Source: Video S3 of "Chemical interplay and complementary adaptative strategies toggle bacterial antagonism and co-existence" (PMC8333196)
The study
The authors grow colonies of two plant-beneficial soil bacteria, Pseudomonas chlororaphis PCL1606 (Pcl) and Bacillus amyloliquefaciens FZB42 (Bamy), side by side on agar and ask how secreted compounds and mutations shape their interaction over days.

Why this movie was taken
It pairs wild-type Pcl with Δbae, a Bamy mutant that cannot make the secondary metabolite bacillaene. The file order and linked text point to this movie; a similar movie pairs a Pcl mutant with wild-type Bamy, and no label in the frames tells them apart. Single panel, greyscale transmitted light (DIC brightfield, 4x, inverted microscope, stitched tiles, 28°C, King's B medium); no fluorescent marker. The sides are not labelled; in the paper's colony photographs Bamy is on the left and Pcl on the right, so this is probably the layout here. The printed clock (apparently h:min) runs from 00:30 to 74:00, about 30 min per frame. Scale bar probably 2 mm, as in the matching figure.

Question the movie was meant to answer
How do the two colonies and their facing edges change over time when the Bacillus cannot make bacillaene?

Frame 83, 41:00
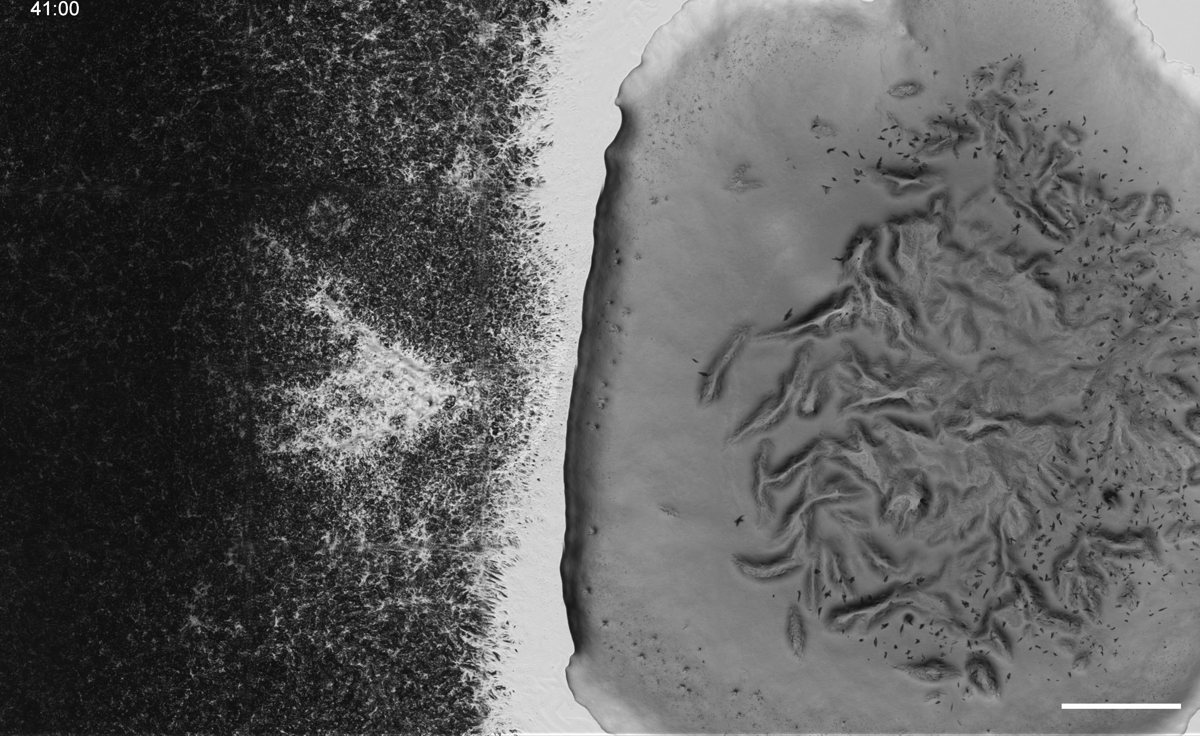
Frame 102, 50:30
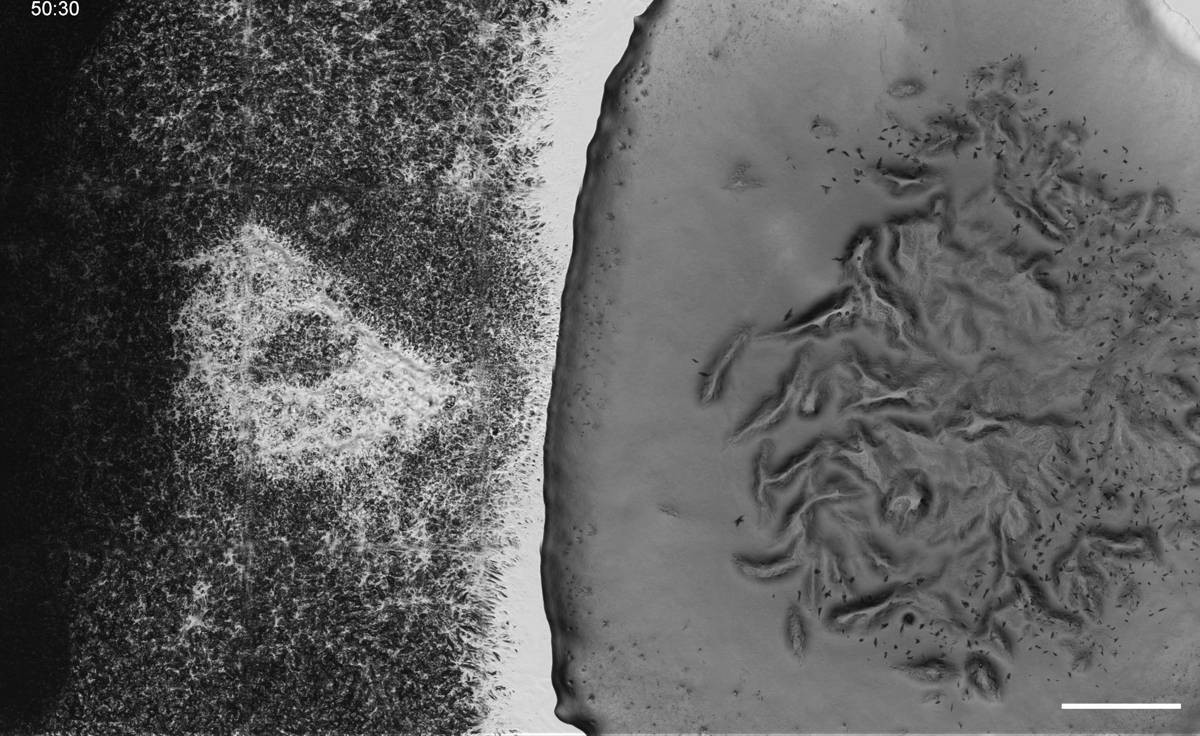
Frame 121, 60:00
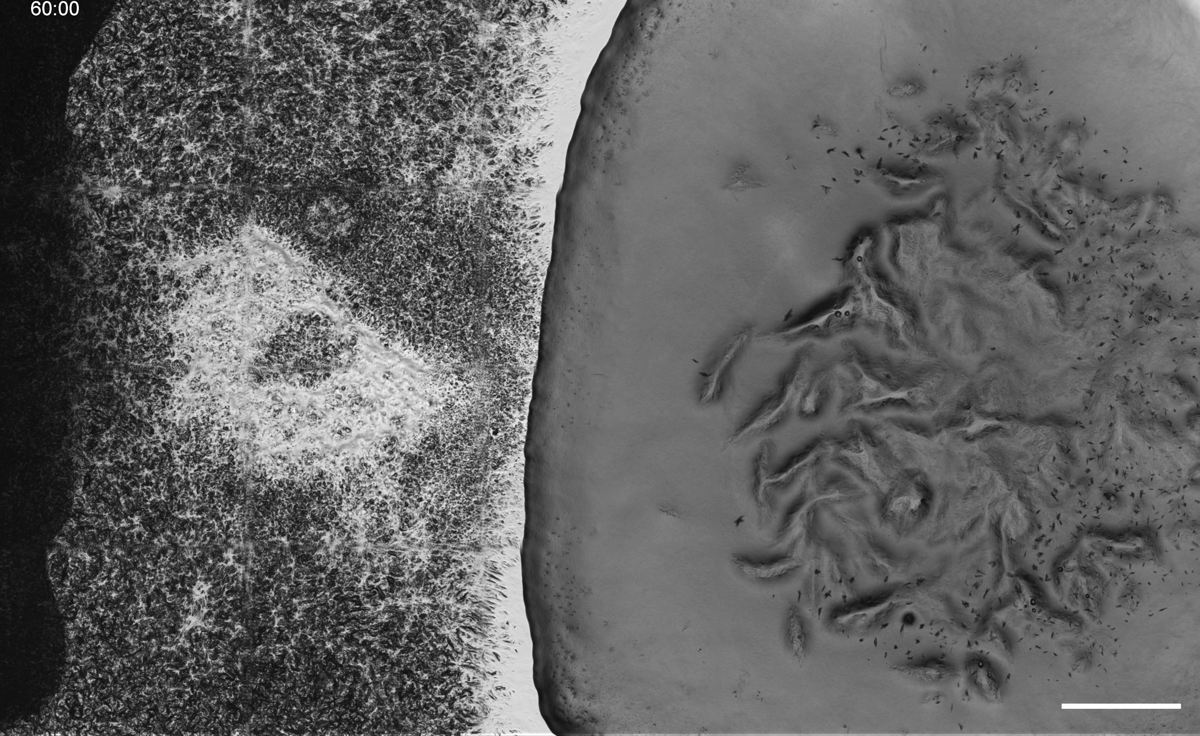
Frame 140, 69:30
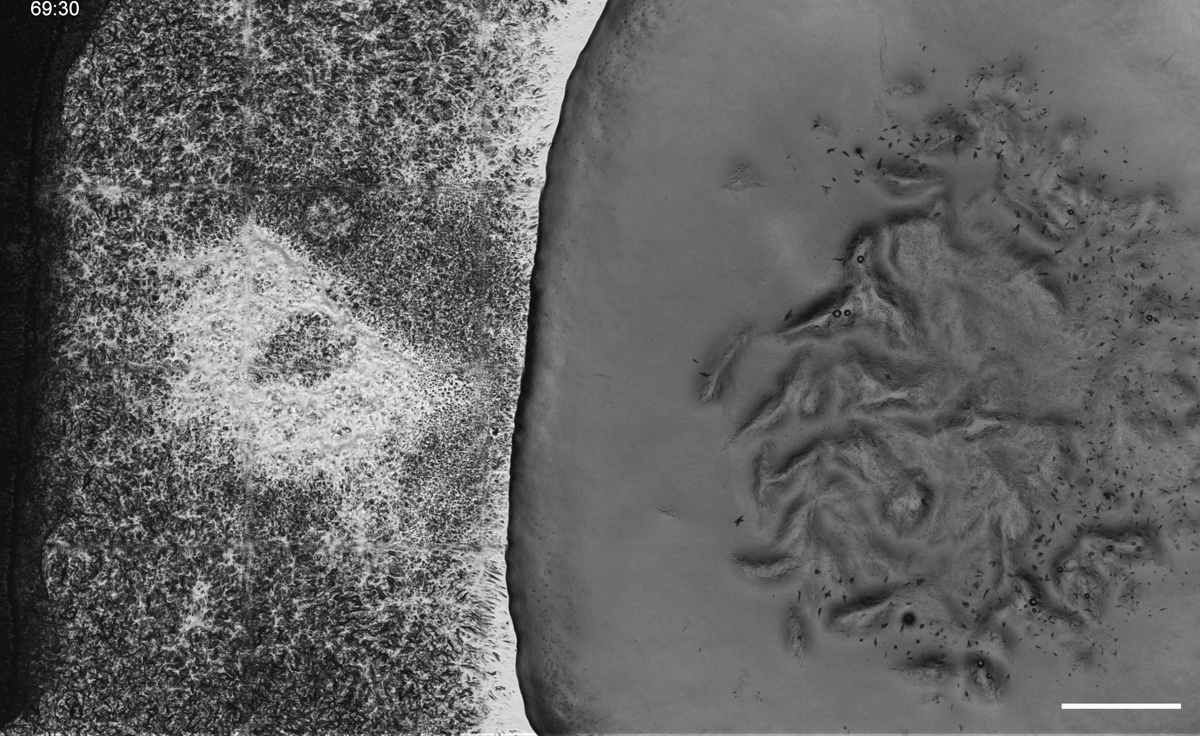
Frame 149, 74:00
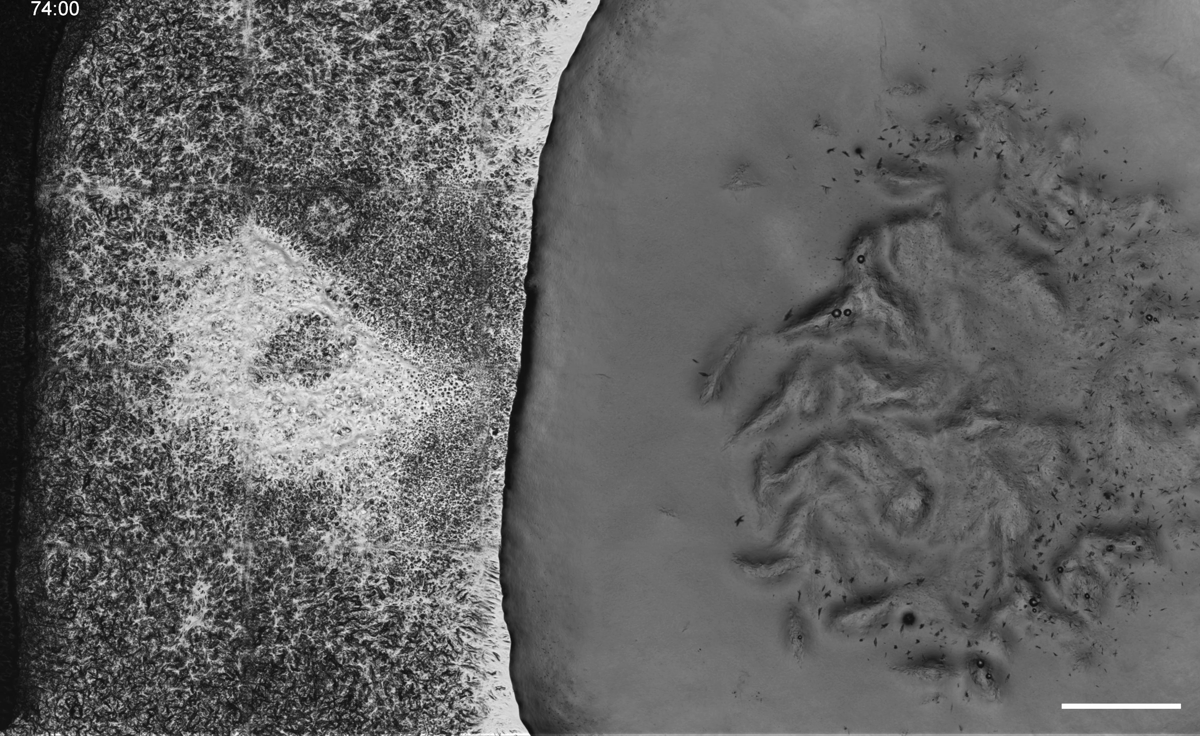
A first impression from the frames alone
A second, finer stage of Bacillus loss starts long after the first front, just ahead of the arriving Pseudomonas. Seen: until about 57:00 this strip is a coarse, connected network left by the first front. From about 59:00 to 61:00 it breaks into separate fine dots and pales, and by 74:00 a pale path joins the clearing to the Pseudomonas edge. The change lies ahead of that edge, so it is not simple overgrowth. The island and the farther network hardly change meanwhile. This revises the notes, which called the clearing's near side and surviving clumps static. Inference: the first front may kill or thin cells but leave matrix-bound clumps, and a second short-range agent (Pseudomonas enzymes, surfactant or liquid) may later dissolve what joins them, with the dots perhaps spore-rich or matrix cores. Late autolysis or slight defocus could also contribute.

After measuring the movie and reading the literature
A slow second front reworks thinned Bacillus
Hours after a first clearing front has thinned a Bacillus colony facing Pseudomonas, a second, slower front moves through the leftovers ahead of the visible Pseudomonas edge; it was seen in 3 of the 4 colony movies measured, and its cause is untested.

When Pseudomonas (Pcl) meets this Bacillus, a clearing front first runs through the Bacillus colony and leaves a coarse dark network. The first reader saw part of that network break into dots at 59-61 h. The change is real, but it is part of something earlier and larger. Its cause is untested: there is no Bacillus-alone movie, death or matrix reporter, or applied Pcl fraction.

Kymographs of fine-detail change show two fronts. The second appears near the Bacillus margin at about 30 h and moves inward in all five row bands, weakly in two. It travels 36-56 um/h, against about 34 um/h for the Pcl edge, 1.2-2 mm ahead of it if the bar is 2 mm. Coarse texture fell in 5 of 5 columns it crossed, but fine texture rose in only 2. The striking dots belong mainly to the tip, where fine/coarse rises from 1.12 to 2.61; the upper strip did not refine. Paling is weaker than claimed: tip brightness peaks at about 54-58 h, then falls, and no new pale path opens. Defocus is unlikely: a grain keeps its core and rim, and blurring late frames does not recreate early ones.

A second front was found in 3 of 4 measured colony movies. In mmc5 (wild types) it moves from x570 to x359 between 42 and 133 h while the Pcl edge stands still; brightness rose at 10 of 10 positions and coarse texture fell at 8 of 10, but fine texture fell at all 10, unlike the tip here. In mmc8 (FusA mutant) it runs ahead of the mutant. In mmc10 (glpK Bacillus) no sharp line appears. One file per strain pair limits this.

The delay between fronts grows across 7 of 7 usable columns, from 10 to 36.5 h, so a fixed autolysis clock fails here; graded autolysis does not. Square-root-of-time travel fits one mmc5 band and not the other, and front and edge speeds are uncorrelated. A slow agent from the Pcl side is therefore an inference, at about 55%; enzyme, surfactant and liquid are not separated.

The paper partly has this. For wild types it reports a non-contact 'second wave of cell death', with a 'leading edge 2' from about 40 h, near zero for glpK. My mmc5 line may be that edge, but it continues past the stated 60 h stabilisation. For the bacillaene mutant, Fig 3 and text give only Pcl growth and inhibition. Left as new: the second front in that movie and in mmc8, its texture, and its position-dependent delay. Deciding test: live/dead and matrix reporters across the front, a Bacillus-alone control, and cell-free Pcl fractions on thinned Bacillus.

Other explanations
1. Bacillus autolysis or ageing: a fixed-time clock fails in the main movie (7 of 7 columns) and, from the two tracks, in mmc5. Autolysis graded by nutrient or toxin dose is not excluded; a Bacillus-alone movie is missing. About 20%.
2. Liquid or surfactant wetting that rearranges debris without dissolving it: fits dots in pale ground and flat or falling mean in the main movie; fits loss of dark material in mmc5 less well. About 15% as sole cause.
3. Focus, agar height or stitching: against it are the grain, blur and registration tests and mmc5's front moving with a static Pcl edge. About 5%; no through-focus stack exists.
4. Pcl overgrowth: front is over 1 mm ahead of the visible edge by the printed bar; an invisible thin film of Pcl cells is not excluded. About 5%.
5. Tail of the first front: two separate kymograph tracks. Unlikely.

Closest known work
Nearest: PMC8333196 (source, opened): same - a non-contact second wave in WT Bamy, plotted as edge 2; differs - called cell death, not reported for the bacillaene mutant or opposite the FusA mutant, no texture change, no delay between fronts at one place. Left as new: the front in those two movies, the texture signature, the position-dependent delay, and movement to 133 h in mmc5.
PMC6478825 (opened, passages): same Pseudomonas strain, B. subtilis 3610, mainly LB; matrix blocks infiltration, matrix mutants are overrun; no second debris front in the passages read.
PMC5180123 (opened, passages): B. cereus vs Pseudomonas inhibition zone from a secreted inhibitor; no second front in the passages read.
PMC10100999 (abstract in search only): T6SS toxin Tse1 and sporulation.
PMC11458576 (abstract in search only): timed pulse of eDNA degradation in B. subtilis biofilms.
Six searches gave no closer result; open literature only.

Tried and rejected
Onset at 59-61 h: rejected. Change confined to the near-tip strip: rejected, though the dot signature is strongest there. Late opening of a pale path: not supported. Defocus: not supported. Diffusion law: 1 of 2 bands, not claimed. Coupling of front and edge speed: none in 5 of 5 bands, weakened by pixel noise. Rising fine texture as a general signature: rejected (2 of 5 columns in main, 0 of 10 in mmc5). Connected-area counts were threshold-sensitive. Correlation maps were too weak alone. Positive control: the kymographs also recover the visible first front and the Pcl edge. mmc10's negative is limited: clock not read, first clearing diffuse. mmc6 was not measured.

